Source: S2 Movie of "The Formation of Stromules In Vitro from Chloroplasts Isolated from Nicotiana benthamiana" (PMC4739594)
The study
The authors isolate chloroplasts from leaves of Nicotiana benthamiana, settle them on poly-L-lysine-coated coverslips in a perfusion chamber, add different fractions of plant extract or control solutions, and examine chloroplast shape by confocal microscopy. Their interest is in stromules, stroma-containing tubules that can extend from the plastid body.

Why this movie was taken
It is part of the basic description of chloroplast morphology, apparently after adding concentrated plant extract (fraction above 100 kDa); the caption does not state the treatment. The plants express NRIP1 fused to Cerulean, a stromal marker shown in grey; red is chlorophyll autofluorescence, marking thylakoids. Single merged panel. The caption says the view pans out, so the field widens and apparent size changes need not be real changes. An arrow drawn by the authors marks an area of interest. The printed clock runs from 00:00 to 00:14 over 15 frames; its unit is not stated and it may simply count frames. No scale bar is visible in the first and last frames.

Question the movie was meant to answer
What is the shape and extent of the stroma-containing structures in this field, particularly near the arrow?

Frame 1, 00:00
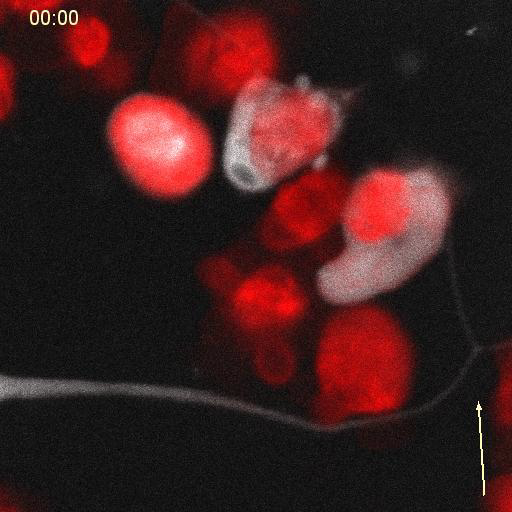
These are chloroplasts freed from their cells, each a double envelope around stroma, the soluble compartment marked by NRIP1-Cerulean, and thylakoids, marked by chlorophyll. In leaf cells, chloroplasts extend stromules, envelope-bounded stromal tubules usually lacking thylakoids, and the cytoskeleton helps extend and position them. Outside the cell that scaffold is largely gone, so the experiment asks what shapes the stroma can still take, apparently with large extract components supplied.

Here the stroma is already far from the compact form. One oval chloroplast keeps NRIP1 overlapping its thylakoids, but its neighbour has stroma displaced to one side around a dark void, and another carries a broad, curved stromal lobe beside a compact thylakoid mass. Many others show chlorophyll with little NRIP1; they have probably lost stroma through ruptured envelopes, or never expressed much marker.

A long, chlorophyll-free stromal tubule tapers from a thick part at the field edge, bends past a chloroplast, and reaches a three-way junction near the arrow. One faint strand runs from there toward the lobed chloroplast, another toward a plastid at the opposite edge. The fairly straight strands meeting at an angle suggest tension, but one frame cannot distinguish a true branch from touching tubules, or show that their stroma is continuous. The thick part's source lies out of view.

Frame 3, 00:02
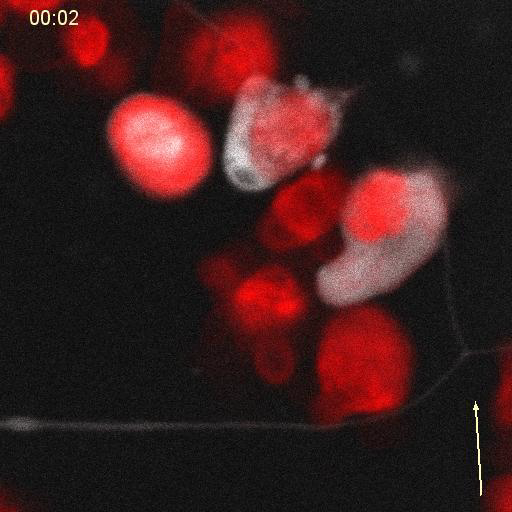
The long stromal tubule is being drawn taut, probably by a pull from its out-of-view end. Its broad, arched part becomes a thin, nearly straight thread, mostly in the first step, and its NRIP1 swelling then shifts toward that end. Stretching or stroma draining outward would thin the tube, though a wide portion sliding out of view, or slight defocus, could contribute. The swelling could be a bulge carried along with the membrane or stroma moving inside it; beading is also known in membrane tubes under tension.

The three-way junction moves toward the long tubule while the neighbouring chloroplast bodies stay almost still, so stage drift does not explain it. The strand toward the opposite plastid lengthens and the one toward the lobed chloroplast swings with it. This supports a mechanical attachment over a chance overlap, but still does not show that stroma passes through. Chamber flow or movement of the unseen plastid could supply the force; active growth is not needed.

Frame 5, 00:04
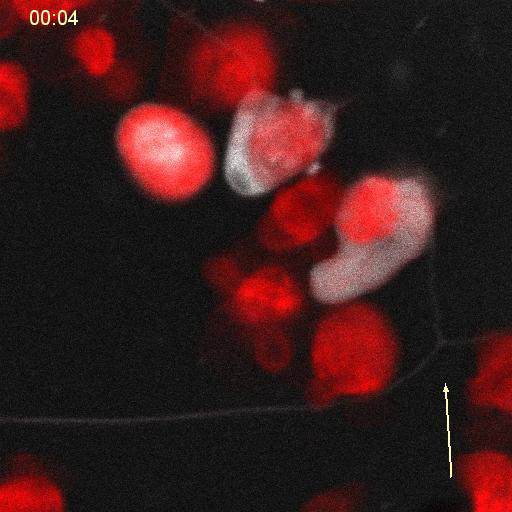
The long stromal tubule is still giving way toward its unseen end, but the pull hardly reaches the junction now. Its NRIP1 swelling has left the view even though the field is widening, and the thread behind it is thinner and dimmer, so the swelling probably slid or drained outward, although lower magnification or a focus change could add to the dimming. The outer stretch also swings away from the chloroplasts, pivoting where it passes the rounded one, which suggests that body snags or supports it.

Once the pan-out is allowed for, the junction shifts only slightly toward the tubule. All three strands persist and the segment beside the rounded chloroplast bows a little, so tension there is probably modest. The side strand now runs to the edge of a newly visible plastid with little NRIP1, so contact is plausible but shared stroma is not shown. The void in the displaced stroma is blurrier, which a small focus or tilt change could explain.

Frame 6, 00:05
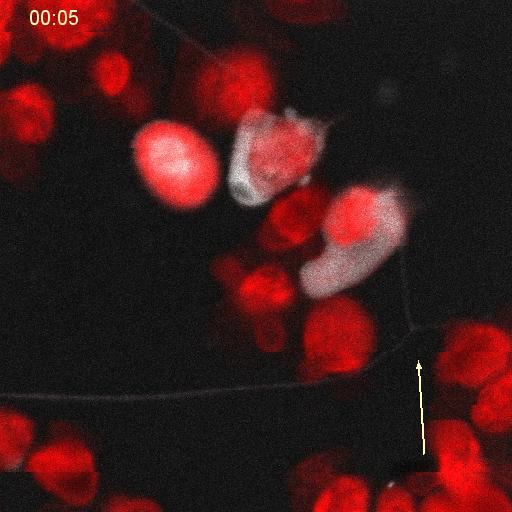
The stromal network has nearly stopped moving, so the pull on the long tubule has either ended or come into balance with its attachments. Once the wider field is allowed for, the junction, the long tubule and the lobed chloroplast keep almost the same relative positions, and all three strands persist. Holding shape without visible growth or retraction fits membrane tubes anchored at several points, although one step is too short to call them stable.

More of the plastid beside the side strand is now in view, and it shows no clear NRIP1. The faint strand reaches its upper margin, so it may only touch or skirt that body; this weakens the case for a shared stroma. The void in the displaced stroma has a sharp rim again, supporting a focus or tilt change behind its earlier blur.

A second thin strand, on the far side of the chloroplast group, can now be followed further. Its near end curves over a plastid with little NRIP1 and meets the margin of the chloroplast with displaced stroma, which is therefore its likeliest source. It is probably another stromal tubule; its other end lies out of view.

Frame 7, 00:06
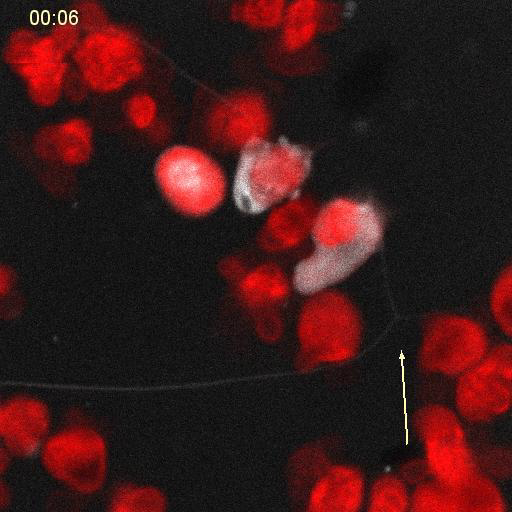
The stromal network is essentially holding its form while the view widens, with no sign of a strong new pull, growth or retraction. The three strands still meet at the junction, the long tubule keeps its gentle bow, and the segment beside the rounded chloroplast curves smoothly toward the junction. Such curves fit low tension, with the tubes perhaps resting on neighbouring plastids or the coverslip. The spacing between plastids shrinks more in one part of the field than another, probably because the zoom changed during scanning, so small relative shifts should not be read as movement.

The chloroplast with displaced stroma keeps its void and still carries small NRIP1-bearing bumps on its margin. A separate NRIP1 body without chlorophyll comes into view beyond the group; it could be a shed stromal vesicle, a tubule fragment or a tubule seen in cross-section. The second thin strand still meets the margin of the displaced-stroma chloroplast and can now be followed away from it across a further cluster of plastids with little NRIP1. It seems to run over these bodies rather than end at one, so it is long as well, and where it leads is not yet visible.

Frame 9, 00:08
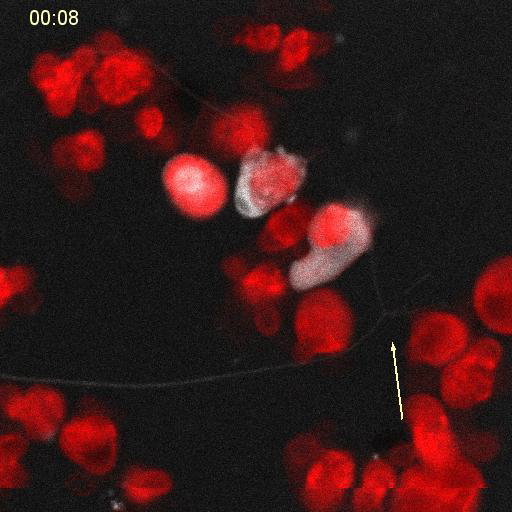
The stromal network still holds its main form, but the long tubule is not quite at rest: in the last step its bow moves outward by roughly a tenth of a chloroplast diameter while the neighbouring plastids stay in place. This fits a slack tube yielding to a weak sideways push, with no strong pull on it. Its source is still hidden.

A faint NRIP1 streak also appears near the junction, running obliquely into the open space between the lobed chloroplast and the large plastid beyond, and only in the last step. It points roughly back toward the junction, but no link is visible. Short streaks with nearly the same slant crossed open space at 00:00, 00:03 and 00:04, so it is most likely a loose stromal fragment drawn out by its own motion during the scan. That suggests liquid is moving through the chamber, and the slant fits drift toward the tubule's unseen end. A tubule swinging into focus is possible; growth is unlikely, as no tip is seen advancing.

The side strand seems to continue faintly above the neighbouring plastid, which strengthens the idea that it skirts that body rather than shares its stroma. The dark void in the displaced stroma blurs again, consistent with a small focus change.

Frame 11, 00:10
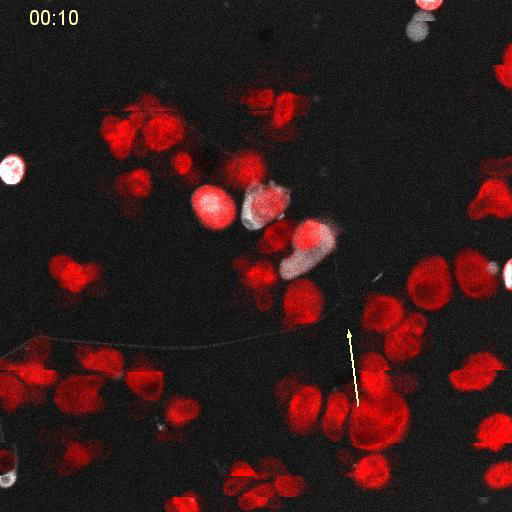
The long stromal tubule proves to be very extended and held at more than one place. From the junction it runs in the same gentle bow, then bends sharply beside a newly visible plastid cluster and leaves the view at a new angle. It spans at least seven chloroplast lengths, and the bend suggests that the cluster snags or supports it, as the rounded chloroplast may do nearer the junction. At the field edge beyond the bend, thin stretches run beside a small plastid to a bright NRIP1 body, cut off by the edge, which may be its far end.

The second strand now gains two ends. It leaves the chloroplast with displaced stroma, crosses the plastid cluster and reaches a chloroplast carrying intense NRIP1, so one thin tube appears to span two NRIP1-bearing chloroplasts. Contact is seen in projection; shared stroma is not shown.

The streak near the junction vanishes at 00:09, and a shorter, brighter rod with the same slant lies nearby at 00:10, with no link to the junction. Loose stromal fragments carried past by moving liquid explain both better than a fourth arm.

Rounded NRIP1 bodies without chlorophyll lie near other chloroplasts. Stroma retention therefore varies widely; the rounded bodies could be shed stromal vesicles or attached blebs.

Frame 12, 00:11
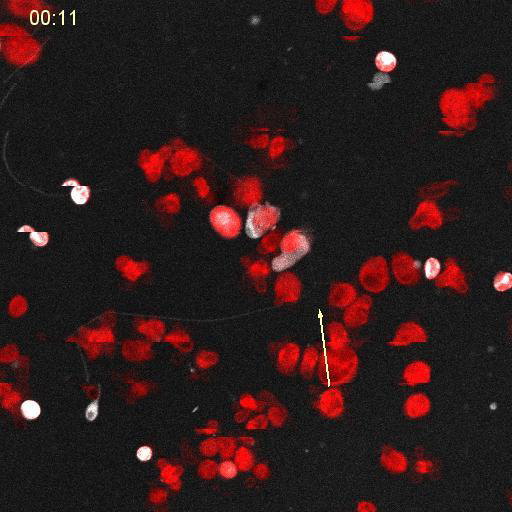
The long stromal tubule now shows a probable far end. It stays gently bowed from near the junction to the plastid cluster, turns around it, and runs on toward an NRIP1 teardrop with a dark centre, whose tapered neck passes close beside a small plastid with compact chlorophyll. The neck points back along the tubule, so the two probably belong together, although the thread is offset beside the small plastid, where the zoom changed during the scan. The turn fits a flexible tube caught or supported by the cluster. The teardrop itself shows little chlorophyll.

A second long tubule comes into view, sweeping in a wide arc from the NRIP1-rich chloroplast toward a distant plastid. The strand from the displaced-stroma chloroplast reaches the other side of the same body, so this chloroplast sits between two long tubules, or one tube passes over it. The arc's open curve suggests little tension.

The loose rod near the junction is gone, and a similar one with the same slant lies elsewhere, supporting drifting fragments. The junction's faint arms are barely resolvable at this zoom, so retraction cannot be inferred. The cut or doubled chloroplasts come from zooming during the scan, not from breakage or division.

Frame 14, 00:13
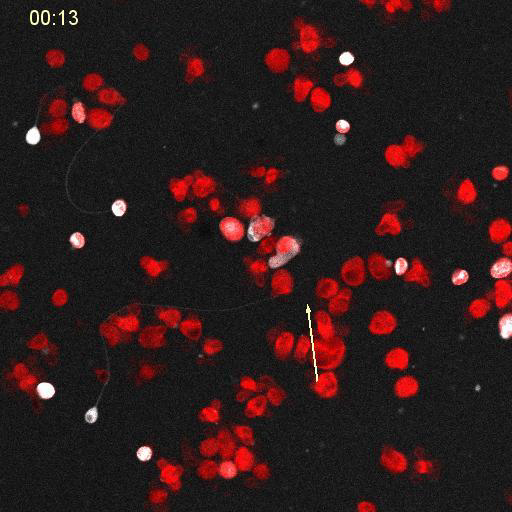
The long stromal tubule is being drawn out at its far end. The NRIP1 teardrop starts to leave the small plastid beside it by 00:12, and between 00:12 and 00:13 it moves away by almost one chloroplast diameter while the settled plastids stay in place. Its tapered neck trails a thread back past the small plastid, where the line bends, so the teardrop is very probably attached to the tubule and that plastid probably acts as a snag point.

The tubule can be followed as one nearly continuous thread for more than ten chloroplast lengths, from near the junction, around the plastid cluster and into the neck. The teardrop shows little chlorophyll, so it may be a stroma-filled swelling or detached vesicle rather than the source chloroplast.

The second tubule repeats this arrangement: it arcs from an NRIP1-rich chloroplast to another plastid cluster, beyond which a faint thread reaches a bright teardrop. The two may be one tubule, but the cluster hides any link. Its arc also bulges outward by up to about a quarter of a chloroplast diameter from 00:12 to 00:13, although its end bodies stay still. Loosely held tubes and bodies yielding to liquid flow explain this most simply; no growing tip is visible.

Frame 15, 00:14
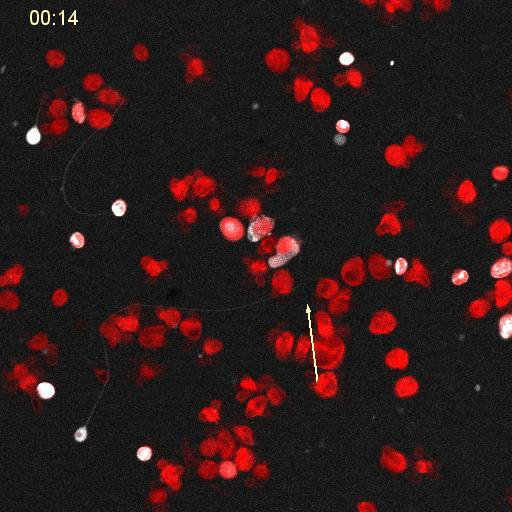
The long stromal tubule keeps being drawn out at its far end, slightly faster than in the step before. The NRIP1 teardrop moves away by about one further chloroplast diameter while the settled plastids stay in place, so this is real movement rather than zoom. Its neck still points along the thread, and the segment between it and the small plastid lengthens by roughly half. This strongly supports a physical attachment and shows that the teardrop is not firmly stuck to the coverslip.

That segment also loses about a quarter of its NRIP1 signal per unit length, and the bow toward the junction hardly changes. Both fit local stretching and thinning of the tube beyond the small plastid, although slack sliding past the plastids or a slight focus change could contribute.

The second tubule's arc bulges outward by up to another quarter of a chloroplast diameter and now shows a small bead, which could be a local swelling or a drifting particle; its end bodies stay still. Liquid flow pushing on loosely held structures is therefore the simplest cause, and it could also explain the early pull, although movement of the teardrop itself cannot be excluded. Shared stroma with the junction's faint arms remains unproven.

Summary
Isolated chloroplasts here carry NRIP1-marked stroma well beyond their thylakoids, in lobes and very long, thin tubules. Without a living cell around them, these flexible membrane tubes seem to be shaped by attachment, tension and probably flow. At 00:00, a thick-ended tubule reaches a three-way junction with faint arms toward a lobed chloroplast and a plastid with little NRIP1. By 00:02 it is thinner and straighter, and the junction has shifted with it; by 00:04 its swelling has left view, probably sliding or draining outward. From 00:05 to 00:08 the network largely keeps its form, with a slight outward drift of the tubule's bow. As the field widens at 00:10, the tubule proves to bend around a plastid cluster, and a second strand proves to run from the chloroplast with displaced stroma to an NRIP1-rich one, from which a long arc continues at 00:11. The first tubule ends at an NRIP1 teardrop that moves away through 00:12, 00:13 and 00:14, about one chloroplast diameter in each of the last two steps, trailing a thinning thread while settled plastids stay put. The second arc bulges outward over the same steps. No growing tip or clear retraction is seen.

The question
The movie answers this partly. It shows shape and extent well: NRIP1 fills broad lobes, displaced stroma, teardrops and chlorophyll-free tubules, one of them followed for more than ten chloroplast lengths (00:13 and 00:14). Near the arrow, three thin strands meet in a Y (00:00 to 00:08), and their joint movement up to 00:02 supports physical attachment. It does not show whether stroma is continuous through the junction or between plastids, because the arms are faint, the side strand may only skirt its neighbour, and the junction is barely resolved by 00:11. The clock probably reads seconds, as the 20-minute movie of this study counts minutes and seconds, but without a stated treatment, untreated control or scale, neither cause nor absolute rate can be judged.

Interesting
1. The thick part of the tubule leaves toward the end where a teardrop later appears. Stroma may drain or slide along the tube and collect there, but the link is a guess because the two are never seen together. Photobleaching the teardrop and tracking recovery, at fixed zoom and with focal stacks, would test exchange.

2. Both long tubules are associated with NRIP1 teardrops showing little chlorophyll; attachment is strongly supported for the first, less so for the second. A long stromule in another movie of this study also ends at such a teardrop, so the form is not unique to this field. They could be stroma-filled ends pinching off as vesicles, or plastids that have lost their thylakoids. Envelope and plastid DNA markers, with correlative electron microscopy, could distinguish these.

3. Settled plastids seem to act as snag points that bend the tubules, while the loose teardrop and arc shift. Loose NRIP1 fragments leave streaks of one common slant from 00:00 to 00:11, which fits liquid moving toward the first tubule's far end, the way its swelling and later its teardrop travel. Flow is therefore the likeliest cause, with moderate confidence, since it is read from a few streaks and zoom and focus also changed. Controlled flow pulses with tracer beads, plus actin and microtubule staining or depolymerising drugs, would separate flow from residual cytoskeletal pulling.

